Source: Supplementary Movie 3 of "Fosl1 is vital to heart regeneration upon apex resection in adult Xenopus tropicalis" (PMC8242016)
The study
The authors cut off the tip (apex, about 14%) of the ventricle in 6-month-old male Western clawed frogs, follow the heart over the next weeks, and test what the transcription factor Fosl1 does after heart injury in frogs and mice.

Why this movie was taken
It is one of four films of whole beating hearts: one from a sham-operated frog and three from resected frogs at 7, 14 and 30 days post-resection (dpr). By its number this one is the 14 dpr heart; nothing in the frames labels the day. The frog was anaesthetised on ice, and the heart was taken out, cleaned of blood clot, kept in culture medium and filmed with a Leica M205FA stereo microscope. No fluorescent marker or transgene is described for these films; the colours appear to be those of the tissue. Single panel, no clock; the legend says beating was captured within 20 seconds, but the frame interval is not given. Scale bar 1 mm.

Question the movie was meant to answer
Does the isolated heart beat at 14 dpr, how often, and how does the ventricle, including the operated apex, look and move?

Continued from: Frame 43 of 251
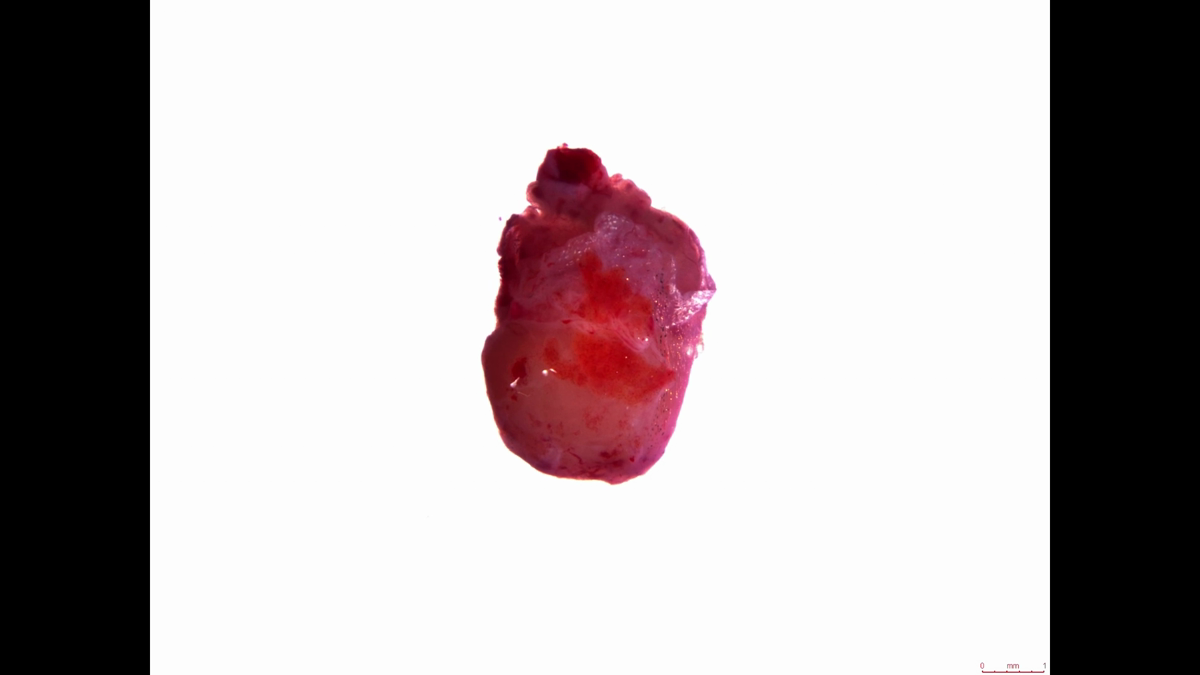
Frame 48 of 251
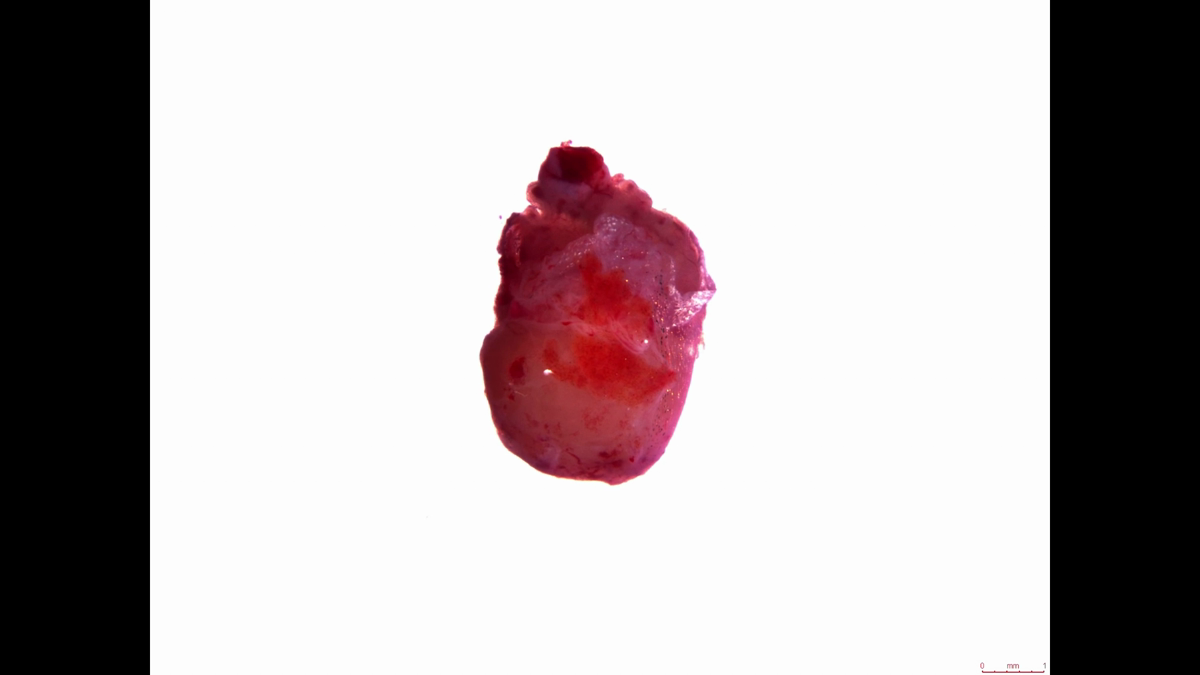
The ventricle relaxes and fills while the base finishes lengthening and nears its next contraction. The ventricle broadens by about 0.06 mm, or 2% of its width, with both sides moving outward, and returns to the width it had before its last contraction. The shoulder on the side away from the shiny membrane carries its blood spot outward by about 0.03 mm, and the wet surface there changes curvature. The same widening came near frames 25–28, one cycle earlier.

The atria keep their width throughout, so the next atrial squeeze, expected near frame 50, has not yet pushed in any blood. The ventricle must be opening by its own relaxation, probably drawing blood in from the atria. The surface colour of its wall does not change enough to show whether its sponge takes up more blood.

The vessel stump moves about 0.03 mm further outward and 0.04 mm sideways by frame 45, then begins to return. The operated tip reaches its outermost position near frame 45 and then nearly stops, in step with the rest of the ventricle.

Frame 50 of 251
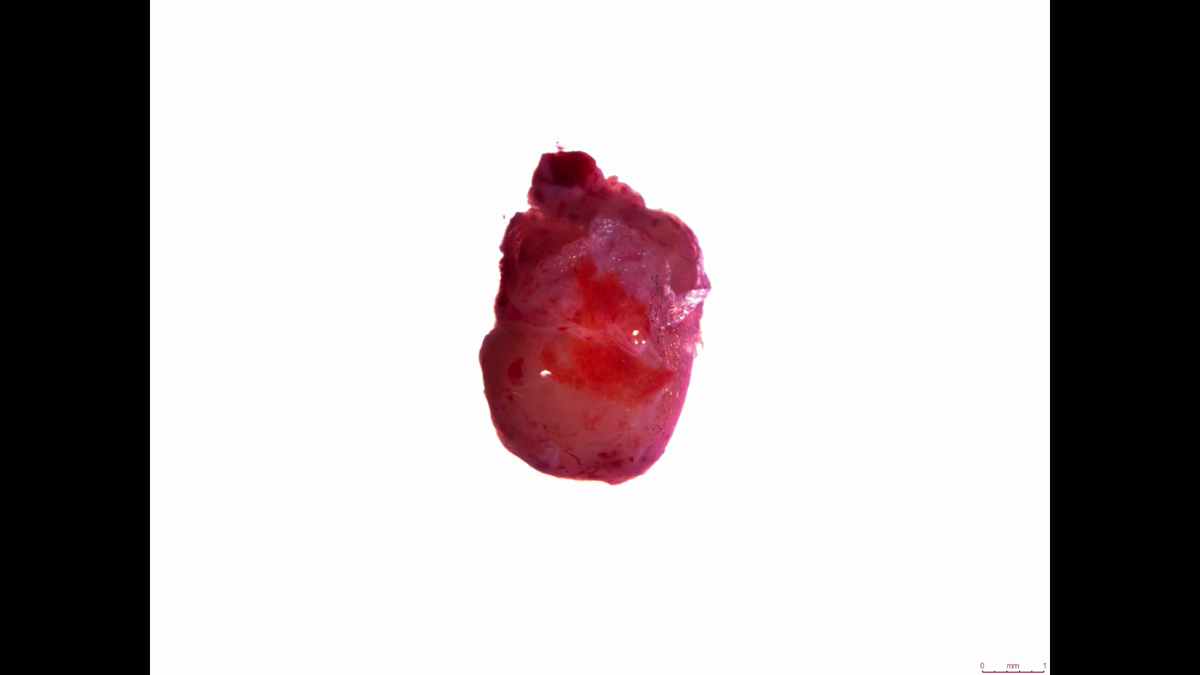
The atria contract for a third time, at the moment predicted from the last cycle. The atrial margins draw inward by about 0.05 mm each and the lobed tissue below the stump narrows, while the vessel stump moves about 0.07 mm toward the ventricle and 0.1 mm sideways. Similar bursts at frames 8–10 and 28–30 show a regular rhythm of about 20 frames per beat, so the pacemaker still works well after isolation.

The middle of the groove shifts roughly 0.06 mm toward the apex. Marks lower on the ventricle move by 0.02 mm or so, so the strip beside the groove is compressed most. Narrowing atria probably bulge lengthwise against the junction, although local shortening of the uppermost ventricular muscle could also pull it. The ventricle keeps the width it gained beforehand, so any blood the atria add does not broaden it visibly. The operated tip barely moves, as expected before the ventricle is activated.

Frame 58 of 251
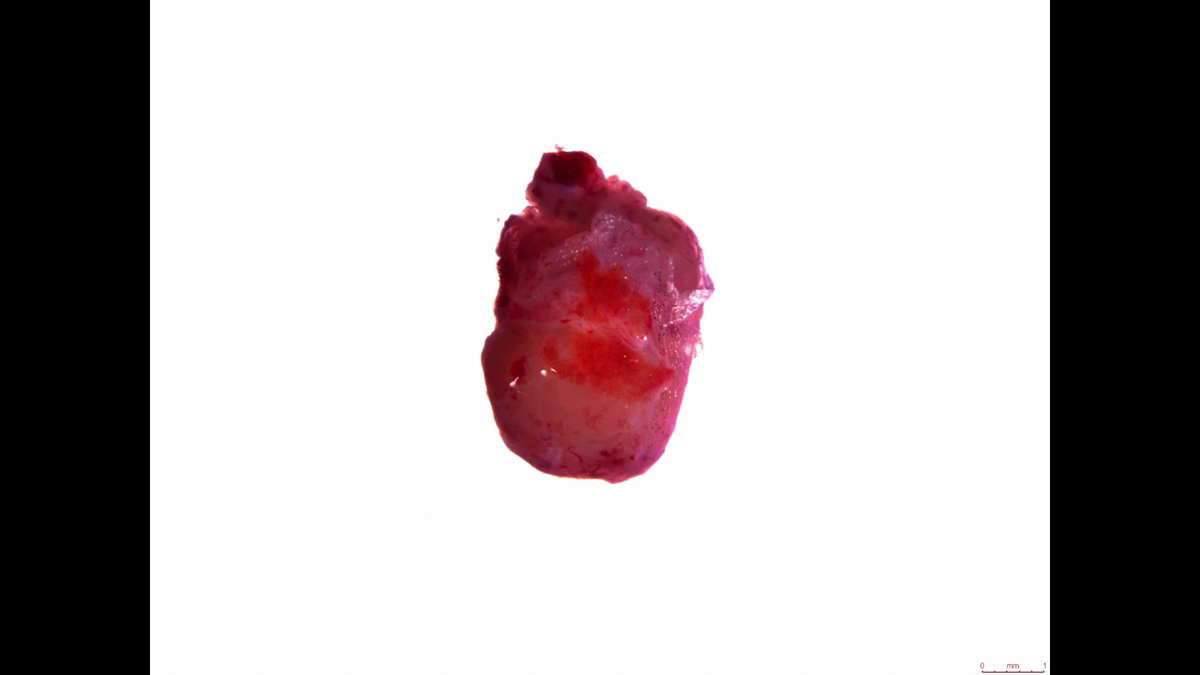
The atria finish their third contraction and refill, and the ventricle contracts in their wake. Up to frame 53 the atria narrow by a further 0.035 mm, and the groove is pushed slightly further toward the apex. By frame 55 both atrial margins spread outward and the middle of the groove returns about 0.09 mm toward the base. The lobed tissue below the stump broadens by frame 58, while the stump end stays nearly still.

The ventricle narrows by about 0.07 mm between frames 53 and 58, more than half of it by frame 55. Both sides draw in, the shoulder's blood spot narrows as the wet wall changes curvature, and the operated tip shifts about 0.03 mm toward the base. The same contraction came near frames 15–18 and 35–38, so it is a regular part of the beat. It starts together with atrial relaxation and about five frames after atrial contraction began, which fits delayed ventricular activation, with the broadening lobed tissue perhaps receiving ejected blood.

Release of the atrial push probably accounts for the groove's return toward the base. Recoil alone is a poor explanation for the narrowing, because the ventricle had widened well before the atria pushed on it.

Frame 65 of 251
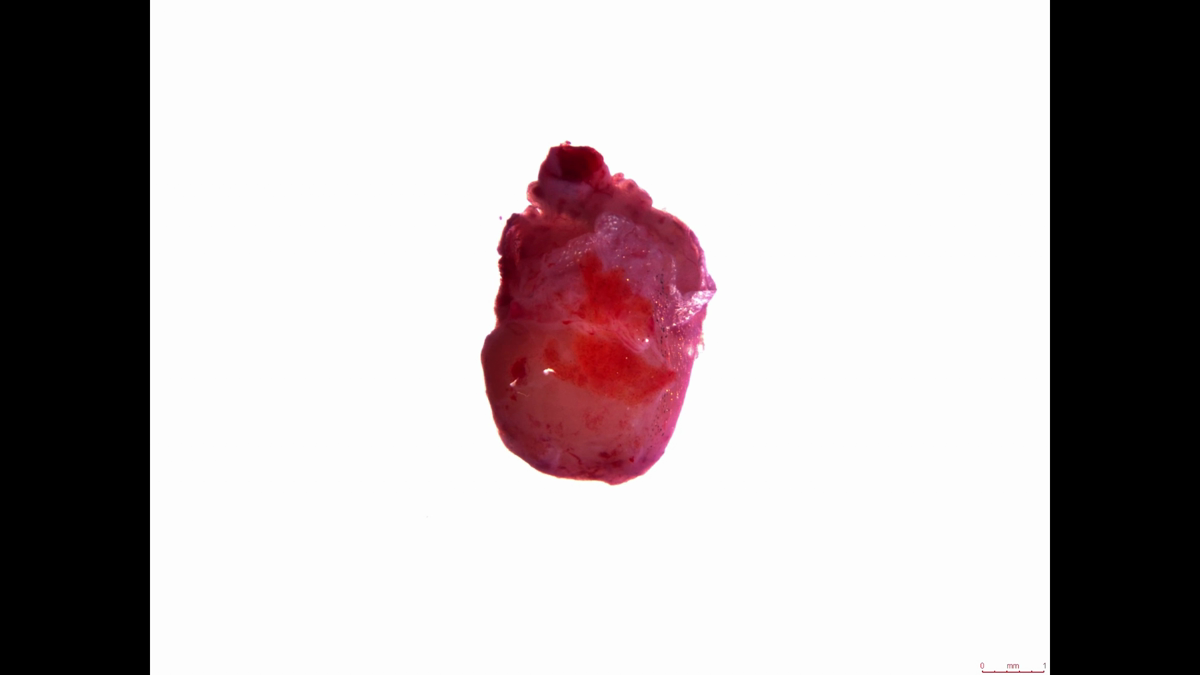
The ventricle relaxes, and the base of the heart lengthens and tilts for the fourth time. Little changes until frame 60. By frame 65 the vessel stump has moved about 0.07 mm away from the ventricle and slightly more sideways. The lobed tissue follows less, and the atrial margins shift only about 0.03 mm the same way. Similar movements near frames 3, 23 and 43 show that the roughly 20-frame rhythm is holding.

From frame 60 the ventricle broadens by about 0.04 mm, its operated tip shifts more than 0.02 mm away from the base, and a reflection on its upper part broadens as the wall changes curvature. The stump's movement therefore starts after a pause, as the ventricle starts to relax. That timing suits an outflow tract springing back once ejection ends. The sinus venosus, hidden on the far side, could instead be contracting ahead of the atria and filling or pulling the base.

The tip moves out with the relaxing ventricle just as it moved in with its contraction, so it is mechanically coupled to the beating muscle.

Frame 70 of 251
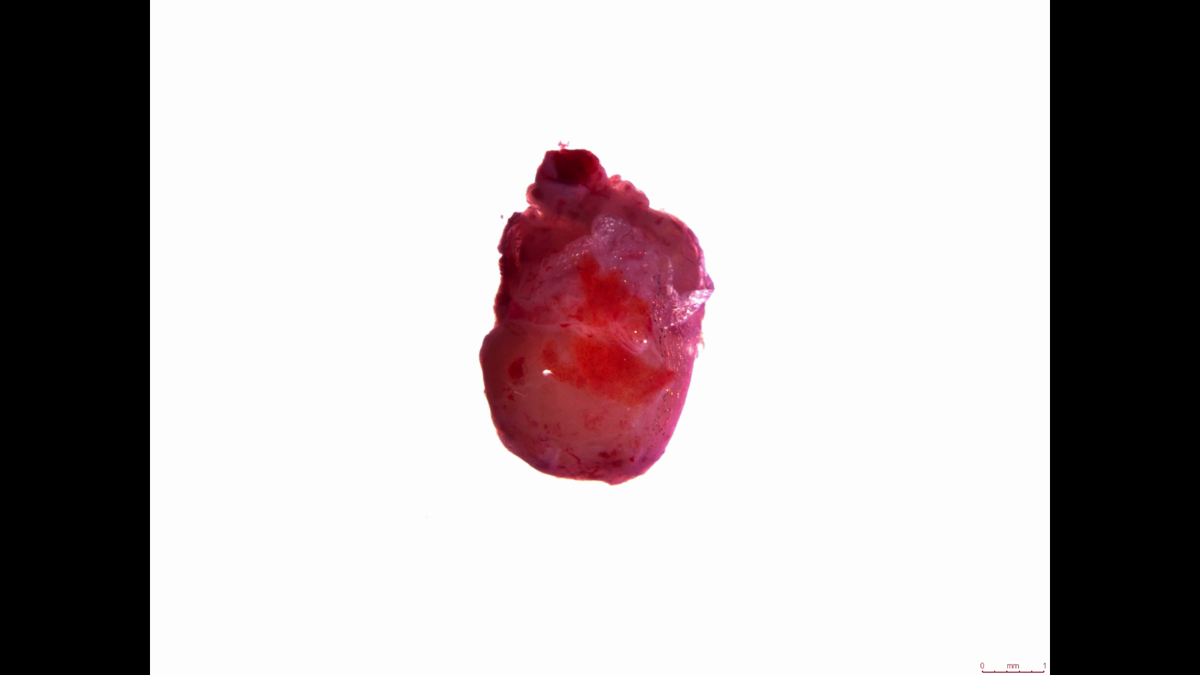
The ventricle finishes widening and the base starts its fourth contraction, on schedule after those at frames 10, 30 and 50, so the pacemaker still fires about every 20 frames. By frame 68 the ventricle has broadened by about 0.035 mm while the base hardly moves. The shoulder edges outward by about 0.03 mm, carrying its blood spot, and the opposite side moves out slightly as well. The groove has barely been pushed, which favours blood entering a relaxed wall over compression by the base.

By frame 70 the cut stump has moved about 0.04 mm toward the ventricle and 0.06 mm sideways, and the lobed tissue has tucked in on one side. The atrial margins draw in only slightly, and the groove has shifted about 0.02 mm toward the apex. This is weaker than at frame 50, probably because the frame catches an earlier moment, with muscle near the stump leading the atria; a weaker beat is also possible. An earlier phase after exactly 20 frames would mean a cycle slightly longer than 20. The operated tip stays still, as expected between ventricular relaxation and the next contraction.

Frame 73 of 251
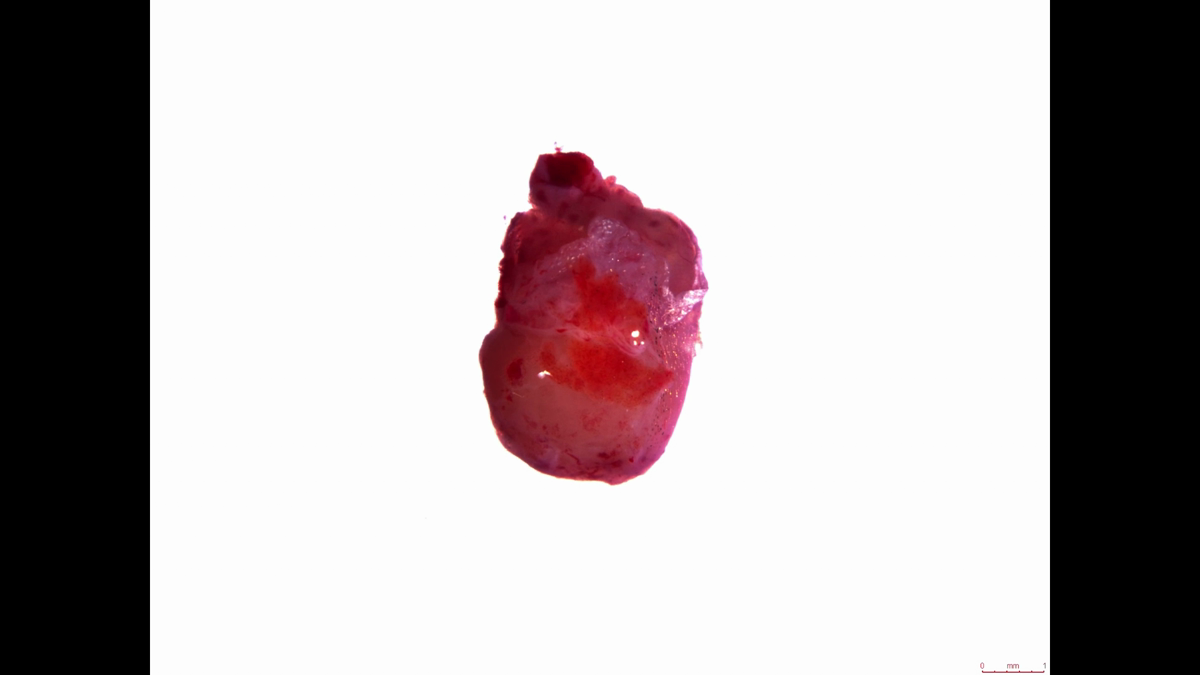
The atria now contract fully, completing the beat that was just beginning at frame 70. The margin on the membrane side draws in by about 0.1 mm and the opposite one by roughly 0.04 mm, while the lobed tissue tucks in on both sides and the stump moves another 0.04 mm toward the ventricle and 0.1 mm sideways. So frame 70 caught an early phase rather than a weaker beat. Movement near the stump preceded most of the atrial narrowing, which fits a wave spreading from the sinus region into the atria, though the sinus itself is hidden.

The middle of the groove shifts about 0.09 mm toward the apex, while the ventricular shoulder and the marks lower down barely move. The shoulder bulged before this push and does not clearly bulge further, so any blood the atria add now is too little to show, or escapes elsewhere in this cut heart. The operated tip stays still, as expected before ventricular activation.

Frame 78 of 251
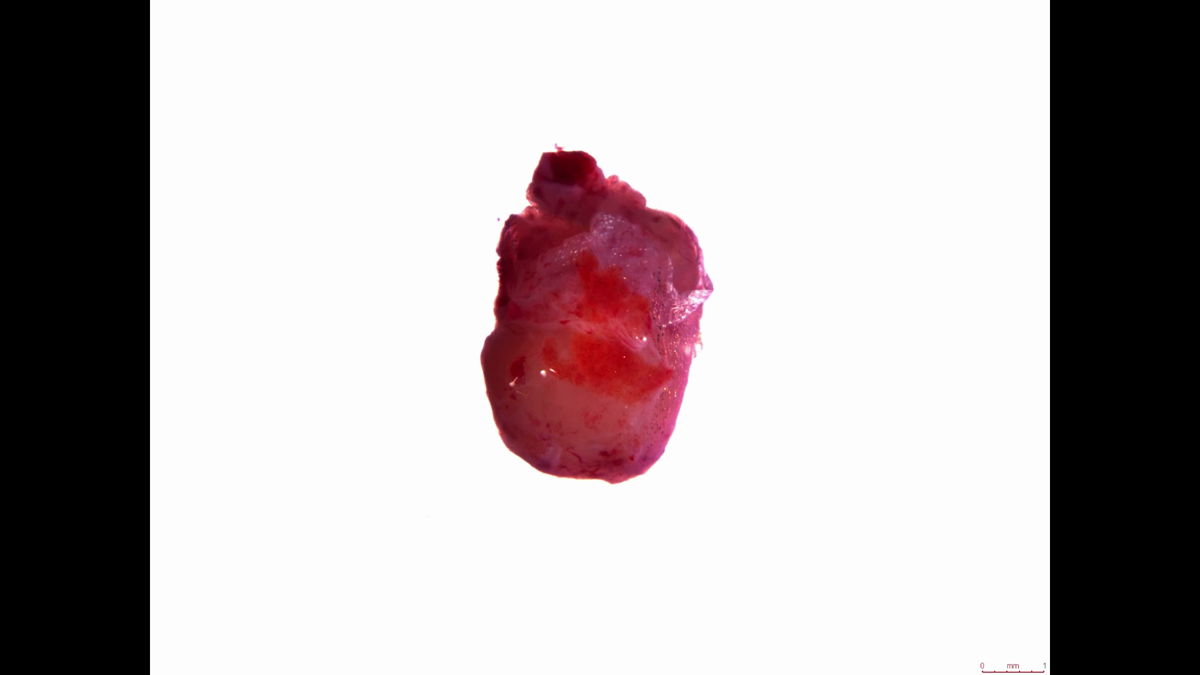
The atria relax and refill after their fourth contraction, and the ventricle contracts. The base largely holds its shortened shape until frame 75. By frame 78 both atrial margins have spread outward, widening the atria by about 0.06 mm, and the lobed tissue below the stump has broadened by about 0.1 mm in total. The middle of the groove returns roughly 0.1 mm toward the base, undoing the atrial push.

The ventricle narrows by about 0.06 mm from frame 73, nearly all of it after frame 75, and its operated tip shifts about 0.025 mm toward the base. The shoulder moves in and its blood spot narrows as the wet wall changes curvature, as near frames 18, 38 and 58. This is the fourth ventricular contraction to follow an atrial one, so conduction to the ventricle has not failed in any beat seen.

At frame 55 this phase was already well under way, yet 20 frames later it had barely begun. With the early phase caught at frame 70, this suggests that the cycle is slightly longer than 20 frames. The tip moves with the ventricle, but that does not show whether its own muscle shortens.

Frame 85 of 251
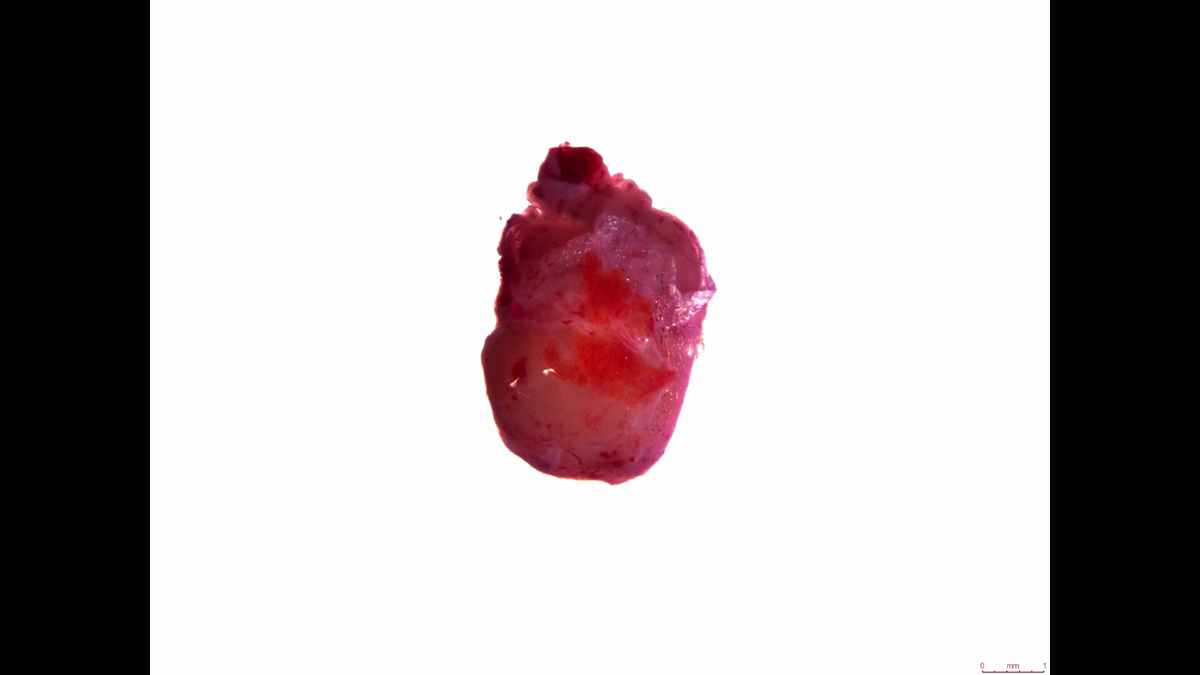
The ventricle ends its contraction and starts to relax, and the base of the heart lengthens and tilts for a fifth time. The ventricle is narrowest near frames 80–83. By frame 85 it has broadened by nearly 0.03 mm, and its operated tip has shifted about 0.02 mm away from the base. The lobed tissue below the stump spreads slightly on the membrane side from frame 80, but the stump end barely moves until frame 83. By frame 85 the stump has moved about 0.06 mm away from the ventricle and 0.07 mm sideways, while the atrial margins shift 0.03 mm or less.

The stump had already moved at frames 23 and 43 but hardly at all at frame 83, so this supports a cycle slightly longer than 20 frames. Ventricular relaxation has slipped later by the same amount, so the two movements keep step. That link suits outflow-tract recoil as ejection ends, although a sinus firing at this point in each cycle would also keep time with it.

A reflection on the upper ventricle broadens, as it did near frame 65, consistent with the wall changing curvature as it opens.

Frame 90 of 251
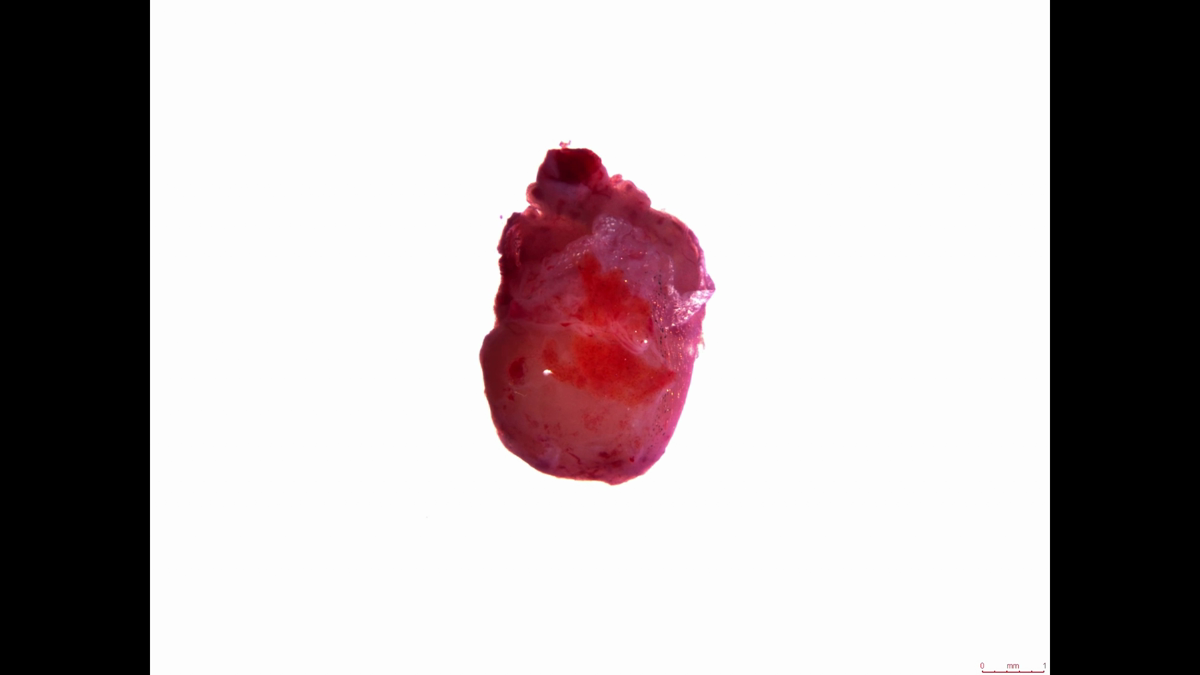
The ventricle relaxes and fills, and then the base of the heart begins its fifth contraction. By frame 88, while the vessel stump is still held outward, the ventricle has broadened by about 0.04 mm, and by frame 90 by about 0.05 mm, with both sides moving out. The shoulder edges outward by roughly 0.03 mm, its blood spot looks rounder and a reflection on it fades. This order recalls frames 48 and 68–70 and fits blood entering a relaxed wall before the atria squeeze. The atria hold their width until frame 88, so they are not driving this filling by contraction.

Only between frames 88 and 90 does the stump shorten, by about 0.03 mm toward the ventricle and 0.04 mm sideways. The atrial margins and groove barely move, so the frame catches muscle near the stump leading the atria, as at frame 70. The contraction has progressed slightly less than it had at frame 70, again as expected if the cycle is a little longer than 20 frames. The operated tip hardly moves, having already returned outward as the ventricle relaxed.

